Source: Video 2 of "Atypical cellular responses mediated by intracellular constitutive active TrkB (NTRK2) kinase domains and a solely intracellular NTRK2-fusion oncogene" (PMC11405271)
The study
The authors express the receptor tyrosine kinase TrkB, mutants of it and a TrkB kinase fusion protein in cultured human cell lines, and ask how the kinase affects signalling, cell shape and the actin cytoskeleton.

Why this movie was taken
To follow actin in living cells that express TrkB. HEK293 cells were co-transfected with wild-type TrkB (label "TrkB-wt") and GFP-actin, and imaged live about 24 h later on a confocal microscope. The single greyscale channel is GFP-actin; TrkB itself is not visible. One panel, an x-y time series of 75 frames; the printed clock runs from 0.00 to 291.56 s, about 3.9 s per frame. Scale bar 25 µm. Other movies in the set show cells with a TrkB mutant, TrkB-YFF.

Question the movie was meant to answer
What do the shape, the cell edge and the GFP-actin signal of cells expressing wild-type TrkB look like over about 5 min, and do they change?

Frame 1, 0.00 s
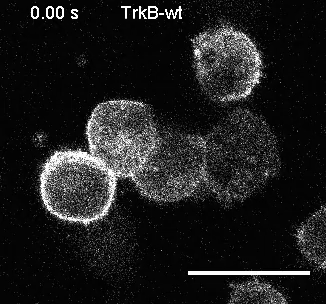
These HEK293 cells carry two introduced proteins: TrkB, the BDNF receptor tyrosine kinase, which is not visible here, and GFP-actin, which reports both soluble actin monomers and filaments. Beneath the membrane, actin filaments and myosin II form a contractile cortex that opposes internal pressure. Where adhesion and Rac-driven Arp2/3 activity dominate, actin instead pushes out lamellipodia, and HEK293 cells normally lie flat and polygonal. In other work, overexpressed TrkB can autophosphorylate without ligand and signal to Rho-family GTPases, so the movie asks whether kinase-expressing cells remodel their edge within minutes.

At the start the in-focus cells are rounded, about 15 µm across, some touching in a small cluster. Actin in the brightest cell is concentrated in a nearly continuous cortical shell, thicker on the side towards its neighbour, around a dimmer interior that probably includes the nucleus. The isolated cell has a patchier cortex, and others show mostly diffuse GFP-actin, probably reflecting differing expression or focal height. Beside the brightest cell lies a very dim, rimless patch that tapers to a point: probably a flatter cell, or a spread foot, mostly outside this plane. I see no clear lamellipodia, stress fibres or large blebs in the sharp section, which fits high cortical tension with weak spreading. TrkB signalling could cause this, but poor attachment, mitotic rounding or transfection stress could too, and one frame cannot separate them.

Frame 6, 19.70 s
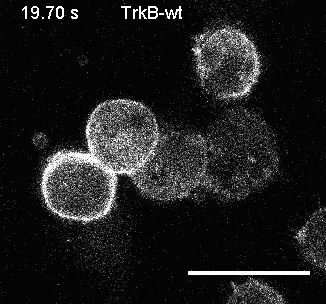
The cell above the brightest one rounds up, and its thin actin cortex becomes easier to trace. Its flattened free side becomes a smooth arc over about the first 12 s. By 19.70 s GFP-actin also outlines the side facing its dimmer neighbour, where the border was previously blurred. Continued actin assembly with myosin tension could do this, drawing an uneven surface towards a sphere within seconds. In other blebbing cells, a new cortex forms under bare membrane over tens of seconds, so this rounded part could also be a large bleb regaining its cortex. A slight roll or height change through the optical section could sharpen the rim too, and I cannot exclude that.

The brightest cell keeps its shape and its thickened cortical arc, so that asymmetry is stable on this timescale, even though its filaments are probably turning over. The isolated cell keeps a patchy cortex with only slight edge changes. No cell spreads or extends a lamellipodium, and the difference between neighbours argues against a synchronous response.

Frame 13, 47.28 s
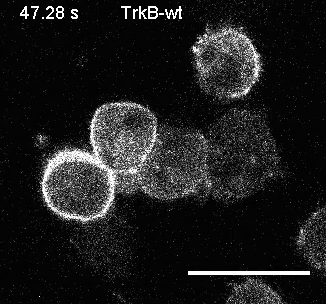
The cell above the brightest one now contracts, and a bleb inflates abruptly at its base. Its actin-rimmed outline narrows by about 1–1.5 µm from roughly 30 s and its free side starts to flatten and sink by 43 s. The gap between the brightest cell and the dimmer neighbour is empty at 39.40 s; by 43.34 s dim GFP-actin reaches more than 2 µm into it, and another 1 µm follows by 47.28 s. This new lobe lacks a bright actin rim, while a cortical line persists across its base. That fits membrane detaching from the cortex, with myosin-driven pressure pushing cytoplasm and soluble actin into it within seconds, faster than lamellipodia usually advance. The lobe could instead belong to the dimmer neighbour or enter the optical section from another height.

Narrowing of the body as the lobe appears favours contraction of the whole rounded cell, although it does not exclude my earlier alternative that the rounded part was itself a large bleb.

The dimmest clustered cell becomes more angular, with a small faint bulge on its outer side. The brightest cell barely changes, so contractile activity differs between neighbours.

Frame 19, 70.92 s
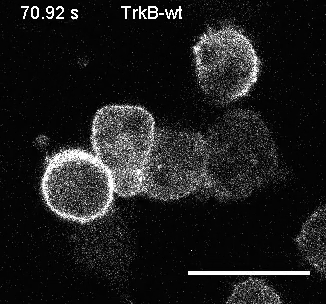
The lobe now reads as a bleb of the cell above the brightest one, and its cytoplasm opens into it as the old cortex at its base comes apart. The basal GFP-actin line is clear to about 55 s, breaks up from about 59 s and is nearly gone by 70.92 s, leaving a continuous interior. That weakens my earlier alternative that the lobe belonged to the dimmer neighbour, though tilt through the optical section could still contribute.

The lobe stops enlarging by about 55 s while its GFP-actin signal rises. By 70.92 s, actin gathers in a patch on the side facing the dimmer neighbour and faintly edges the tip, probably a new cortex assembling under the bleb membrane. Meanwhile the cell body narrows by roughly another 1 µm and its free side flattens, as expected if myosin tension drives cytoplasm into the bleb.

The brightest cell keeps its thick cortical arc, and the dimmest clustered cell loses its angular outline. No cell extends a lamellipodium.

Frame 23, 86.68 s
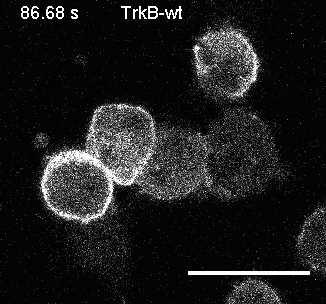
The cell above the brightest one now retracts its basal bleb under a newly assembled actin cortex, while its membrane begins to lift elsewhere. GFP-actin spreads from the earlier patch into a nearly continuous rim around the lobe by 78.80 s, as the lobe narrows from roughly 7 to 5 µm. Its tip then withdraws faster, for a total of about 2 µm by 86.68 s, leaving a tapered, actin-rich end continuous with the cell body. Rim first, retraction second fits other blebbing cells, in which a contractile cortex reassembles before the bleb retracts (PMC4110400). Myosin is not imaged, and movement through the optical section could add to the shortening.

From about 79 s the flank just beside the brightest cell swells outward by about 0.8 µm. The swelling has only a faint edge and traces of the old cortical line remain inside it, so cytoplasm squeezed from the shrinking lobe may be opening a second bleb there rather than simply widening the body.

The brightest cell keeps its thick arc but becomes slightly angular in the last frame, and the isolated cell gains inner actin signal beside its bright cortical spot. Both changes are too recent to interpret. No cell extends a lamellipodium.

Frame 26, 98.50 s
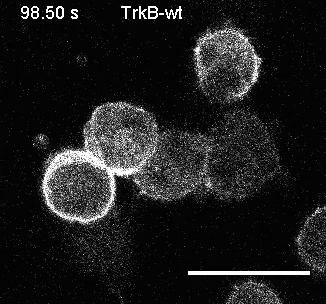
The cell above the brightest one finishes retracting its basal bleb, pulling it in under a dense actin cap. The tip withdraws by about 1.5 µm, mostly before 94.56 s, while GFP-actin at the base thickens into a bright crescent and the taper disappears. Myosin tension gathering the new cortex into a smaller area, plus further assembly, could produce this cap, although overlap with the brightest cell's rim adds to it at the contact.

The flank beside the brightest cell moves out by roughly another 0.7 µm. At 90.62 s two actin lines run there, the older one inside; by about 95 s a thin rim edges the swelling, about 2 µm outside that old line, which is fading. Membrane lifted off its cortex and then recoated would look like this, so the flank probably carries a second bleb, filled as the first one empties. It accounts for more than half of the 1 µm or so gained in body width. The rim over the free side becomes fainter and patchier as that side rounds up, so cortex may be thinning there, or the membrane may be tilted through the section.

The brightest cell keeps its arc; its angle smooths out and was minor. The isolated cell loses its earlier inner signal, and the side facing the dimmest cell swells slightly without a sharp rim, possibly a shallow bleb. Still no lamellipodium forms.

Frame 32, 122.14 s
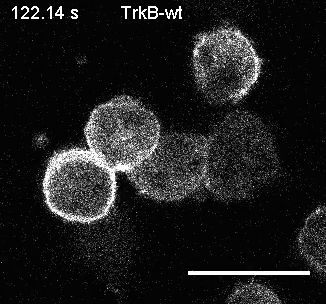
The cell above the brightest one ends its basal bleb and starts a new one on its opposite, free side. At the base, the actin cap shrinks from a broad crescent to a small bright knot and moves inward by just under 1 µm, so the new cortex is probably still contracting and beginning to disassemble. From about 106 s a narrow bulge rises from the free side and broadens, gaining about 1.3 µm by 122.14 s. Its edge is faint, and from about 110 s a GFP-actin line lies across its base. That line hardly moves while the membrane advances beyond it, so the membrane has probably lifted off the cortex, and a shift of the whole cell explains little of the bulge. This follows the rim thinning noted at 98.50 s: pressure from contraction elsewhere may have found weaker cortex here.

The flank swelling beside the brightest cell stops expanding and keeps an actin rim, while the old line inside it fades and its edge begins to draw in. Like the basal bleb, it seems to gain cortex before retracting.

The dimmer neighbour extends slightly into the vacated space, or is simply uncovered. The isolated cell stays slightly swollen and weakly rimmed on the side facing the dimmest cell. The brightest cell keeps its thick arc, and no lamellipodium forms.

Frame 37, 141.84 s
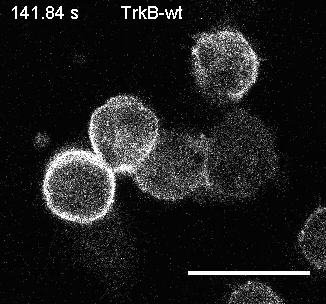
The cell above the brightest one now covers its free-side bleb with new cortex and draws in its flank bleb. The free-side bulge almost stops growing by about 126 s, at roughly 1.5 µm, while GFP-actin sharpens along its edge from about 126–130 s. The line across its base persists beneath the new rim, so two actin layers run there, over 1 µm apart by 141.84 s. The old cortex has therefore not yet come apart, unlike that of the first basal bleb at a similar stage. In the basal bleb, too, expansion stopped before actin outlined the membrane, so this repeat supports blebbing over whole-cell tilt. Retraction has hardly begun.

The body narrows by about 1 µm, mostly because the flank beside the brightest cell pulls in by about 0.8 µm under a clear rim, as expected if myosin tension is retracting the bleb there. The basal knot spreads into a wider, less intense band, probably as the old cap loosens or disassembles.

The dimmer neighbour withdraws its corner from beside that band, and actin marks its contact with the dimmest cell more clearly, perhaps through cortical assembly or a focal shift. The brightest cell keeps its arc, and the isolated cell keeps its weakly rimmed swelling. No lamellipodium forms.

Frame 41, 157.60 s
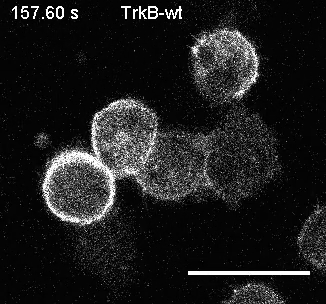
The cell above the brightest one starts to retract its free-side bleb under a completed cortex, repeating the order seen in the basal bleb. GFP-actin becomes a sharper rim over the free side, and the tip withdraws by a little under 1 µm, more slowly than the first bleb did. The old line across the bleb's base stays visible to about 154 s as the rim descends towards it, so the two layers are closing into one thicker band; the bleb appears to be pulled back onto its original cortex. The flanks near the base also draw in, giving a tapered body, as expected if myosin tension is acting around the cell.

At the base, the old actin cap thins and breaks up. In the last frame, dim signal without a bright rim lies up to 1 µm beyond it, beside the brightest cell. Pressure may be opening a new basal bleb where the cap has weakened, but tilt or a neighbour's edge could look the same.

The dimmest cell bows into its neighbour and shows a small faint bulge at its free edge, both too recent to interpret. In the isolated cell, the dim area beneath the bright cortical spot is clearer. The brightest cell keeps its arc, and no lamellipodium forms.

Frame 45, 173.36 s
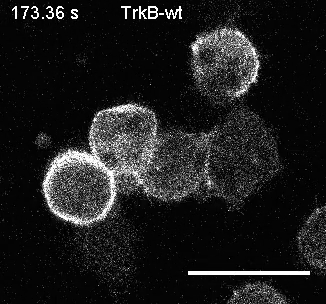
The cell above the brightest one finishes retracting its free-side bleb and then inflates a second bleb at its base, where the first one formed. Its free side sinks by about 1 µm and flattens as the bleb's rim and the old cortex beneath it merge into one thick, bright GFP-actin band, as expected if myosin tension is gathering cortex there.

The dim signal beyond the base barely changes to 165.48 s. By 169.42 s the lobe has burst about 2 µm into the gap beside the brightest cell, and by 173.36 s it gains a little under 1 µm more. The new lobe has no bright rim, and a faint actin line remains across its base, like the first bleb at 43–47 s. A jump within one frame, after the free side has been contracting for about 30 s, supports pressure driving cytoplasm through weakened cortex at the opposite pole. In other blebbing cells, too, blebs expand much faster than they retract (PMC7817837). Alternation between poles could be a cortical oscillation, but tilt remains possible.

The dimmest cell's bowed contact straightens, so that bow was transient. The brightest cell keeps its arc, and no lamellipodium forms.

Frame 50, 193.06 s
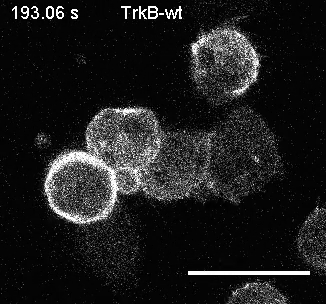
The cell above the brightest one now covers its second basal bleb with new cortex while contracting its opposite, free side. The bleb stops advancing by about 177 s. GFP-actin then begins to edge it from about 181 s, forming a nearly continuous rim by 193.06 s around a lobe about 5 µm across. Again expansion has ended before actin outlines the membrane. Here the actin line across the base persists, so the old cortex probably still restricts the neck; the bleb has scarcely retracted.

At the free side, GFP-actin gathers into a short, bright band on a surface that flattens and sinks by another 0.8 µm, resembling the cap left by the first bleb. The shoulders beside it round out and the body widens by up to 2 µm at its broadest, mainly towards the dimmer neighbour. On that flank an older actin line stays about 1.5 µm inside the new edge. Cytoplasm pushed sideways by the contraction may therefore be lifting membrane into a shallow flank bleb, although overlap with the neighbour's edge could add to the double line.

The dimmest cell withdraws its small bulge. Faint streaks appear outside the isolated cell's cortex, possibly filopodia or retraction fibres. The brightest cell keeps its arc, and no lamellipodium forms.

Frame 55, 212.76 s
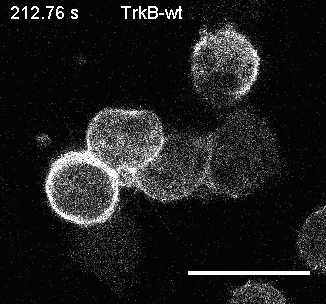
The cell above the brightest one now retracts its second basal bleb, again only after cortex has covered it. The tip draws back steadily by just over 1 µm and the lobe narrows from roughly 5 to 4 µm, while its sharp GFP-actin rim gives way to a denser, brighter mass that peaks at the neck by 212.76 s. As in the first bleb, myosin tension is probably gathering the new cortex into a smaller area, with actin left at the base; retraction is not finished.

On the flank facing the dimmer neighbour, the outer rim sharpens while the line inside it disappears by 212.76 s. New cortex has probably formed under the lifted membrane there and the old cortex dispersed, as in the earlier flank bleb. At the free side, the actin band dims and spreads while the surface dips slightly inward between its rounded shoulders. The contracted cortex there is probably disassembling but has not given way to a new bleb.

The dimmer neighbour and dimmest cell become smoother in outline. The isolated cell's cortex gains a small actin-containing protrusion near its bright spot, possibly a microbleb. The brightest cell keeps its arc, and no lamellipodium forms.

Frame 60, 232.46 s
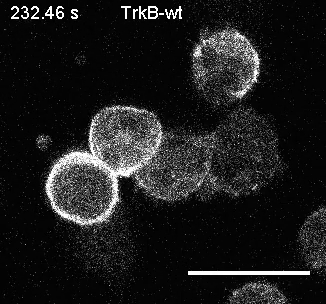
The cell above the brightest one finishes retracting its second basal bleb and reabsorbs it as a dense actin cap. The tip draws in by about 2.3 µm. A ring of new cortex about 3 µm across is still visible at 220.64 s, then collapses by 224.58 s into a short, bright crescent, and the gap beside the brightest cell reopens. From inflation to cap, this bleb took roughly a minute, much like the first one at the same pole, so the contractile cycle has repeated, probably through myosin tension.

As the bleb empties, the opposite free side loses its dip and bows outward by about 0.6 µm under a thin rim while the body narrows by about 1 µm. Returning cytoplasm is probably being pushed into the relaxing pole, but no detached membrane yet shows a new bleb there.

The isolated cell's small protrusion fades, and a fine streak there is transient, while actin brightens in a spot on the nearby cortex. The brightest cell keeps its arc, and no lamellipodium forms.

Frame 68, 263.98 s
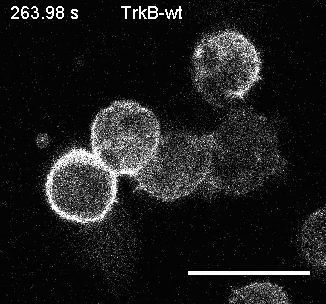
The cell above the brightest one rounds up after its second basal bleb, and its free side then begins to bulge again. The body narrows by about 1 µm, nearly all by 244 s, while the free side moves outward by about 1 µm at a steady rate through the interval. From about 252 s a low swelling with a thin, patchy rim stands up between shallow shoulders. Emptying at the base followed by outward movement at the opposite pole repeats the sequence after the first basal bleb, so the alternation continues. This time no actin line can yet be resolved across the swelling's base, whereas the earlier free-side bleb showed one within seconds of starting. The cortex may have stayed attached and stretched as cytoplasm redistributed, or the detached layer may be too close to the membrane to separate.

At the base, the GFP-actin cap thins from a bright crescent to a narrow line, consistent with disassembly and spreading of the gathered cortex, though tilt could contribute.

The dimmest cell becomes angular again, and short spikes, possibly filopodia or retraction fibres, edge the isolated cell and another cell cut by the border of the field. The brightest cell keeps its arc, and no lamellipodium forms.

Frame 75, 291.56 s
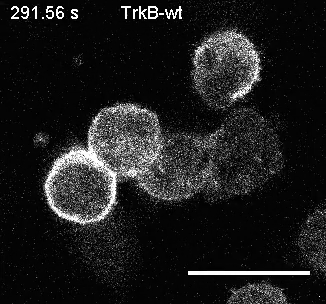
The cell above the brightest one forms a small free-side bleb and then shortens and widens again, so its contractile cycle continues. From about 268 s two GFP-actin lines are separated over the free side, up to about 1 µm apart: a new rim on the low bulge and an older line across its base. They draw together by about 288 s as the surface sinks by about 0.7 µm, flattens between squared shoulders, and the body widens by about 0.6 µm. This is the arrangement seen in the earlier free-side bleb, on a smaller scale, and it fits myosin tension pulling a recoated membrane back while pushing cytoplasm sideways. At the base, the actin line breaks into a small knot, and faint signal edges beyond it at 291.56 s. This resembles the start of the second basal bleb, but one frame cannot confirm a third.

The isolated cell's cortical actin extends into a brighter band beside its persistent swelling, and the dimmest cell rounds up. The brightest cell keeps its arc.

Over about 5 min, these rounded cells show no lamellipodia in this plane, and only one clearly blebs repeatedly. Without a control here, neither feature can be attributed to TrkB.

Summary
These rounded HEK293 cells enclose pressurised cytoplasm in a contractile actin cortex, marked by GFP-actin. The cell above the brightest one repeatedly turns that tension into blebs. A first bleb bursts out at its base between 39 and 43 s without a bright rim, stops growing by 55 s, gains a cortex by 79 s and retracts into a dense actin cap by about 98 s. As it empties, the flank beside the brightest cell lifts off an inner actin line, gains its own rim by about 95 s and is drawn in by about 142 s. A free-side bulge rises from about 106 s over a persistent actin line, stops by about 126 s, and is pulled back onto that line as a thick band by 173 s. A second basal bleb bursts out between 165 and 169 s, is rimmed by 193 s and collapses into a cap by about 225 s, while the flank facing the dimmer neighbour shows a shallower double line. A small free-side bleb follows at about 268–288 s.

Myosin II probably drives the contraction, but it was not imaged. The brightest cell keeps a thick cortical shell and becomes only slightly rounder; the other cells change little. No lamellipodium forms in this plane.

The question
The movie answers the descriptive question partly. The in-focus cells remain rounded, with smooth or angular edges, cortical or diffuse GFP-actin and no visible spreading (0.00 and 291.56 s). Edge and actin change strongly in one cell: a rimmed basal bleb retracts at 86.68 s, a free-side bulge gains cortex over its old actin line at 141.84 s, and actin gathers at the neck of a shrinking basal bleb at 212.76 s. The brightest cell hardly changes across the same frames.

The movie does not show that TrkB causes either rounding or blebbing. TrkB is not visible, the cells were already round at the start, and there is no control here. This field is a detail of the overview in Video 1, so the two are not independent; that overview contains spread TrkB-wt cells with protrusions as well as round ones. In the TrkB-YFF movies most in-focus cells lie flat with filopodia. The contrast is suggestive, but expression is not matched and there is no untransfected or kinase-dead control. One optical section also cannot exclude tilt or basal protrusions: a very dim, tapering patch beside the brightest cell hints at spread material outside this plane.

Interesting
1. Bulging alternates between opposite poles on a roughly two-minute cycle: the basal site reopens about 126 s after its first inflation, and the free side peaks near 138 and 268 s. Contraction at one pole may break weaker cortex at the other, with the flanks taking up displaced cytoplasm. Confidence is moderate for alternation and low to moderate for oscillation, since one cell completed few cycles. Fast volumetric imaging of membrane, actin and myosin II, with blebbistatin or ROCK inhibition, would test it.

2. The basal and flank blebs arise near cell contacts, and the second basal bleb emerges where the first left a fading actin cap. Disassembling cap or contact-weakened cortex could make these sites prone to detachment. The free-side blebs, away from contacts, show that contact is not required. Confidence is low to moderate. Compare isolated and touching cells, image ezrin, and weaken the opposite cortex by laser ablation.

3. The brightest cell has a thick cortex and does not visibly bleb. A stronger cortex could resist detachment, but GFP-actin dose, TrkB level or cell-cycle stage could also differ. Confidence is low. Relate blebbing to tagged TrkB, actin level and a mitotic marker, with kinase-dead and empty-vector controls.

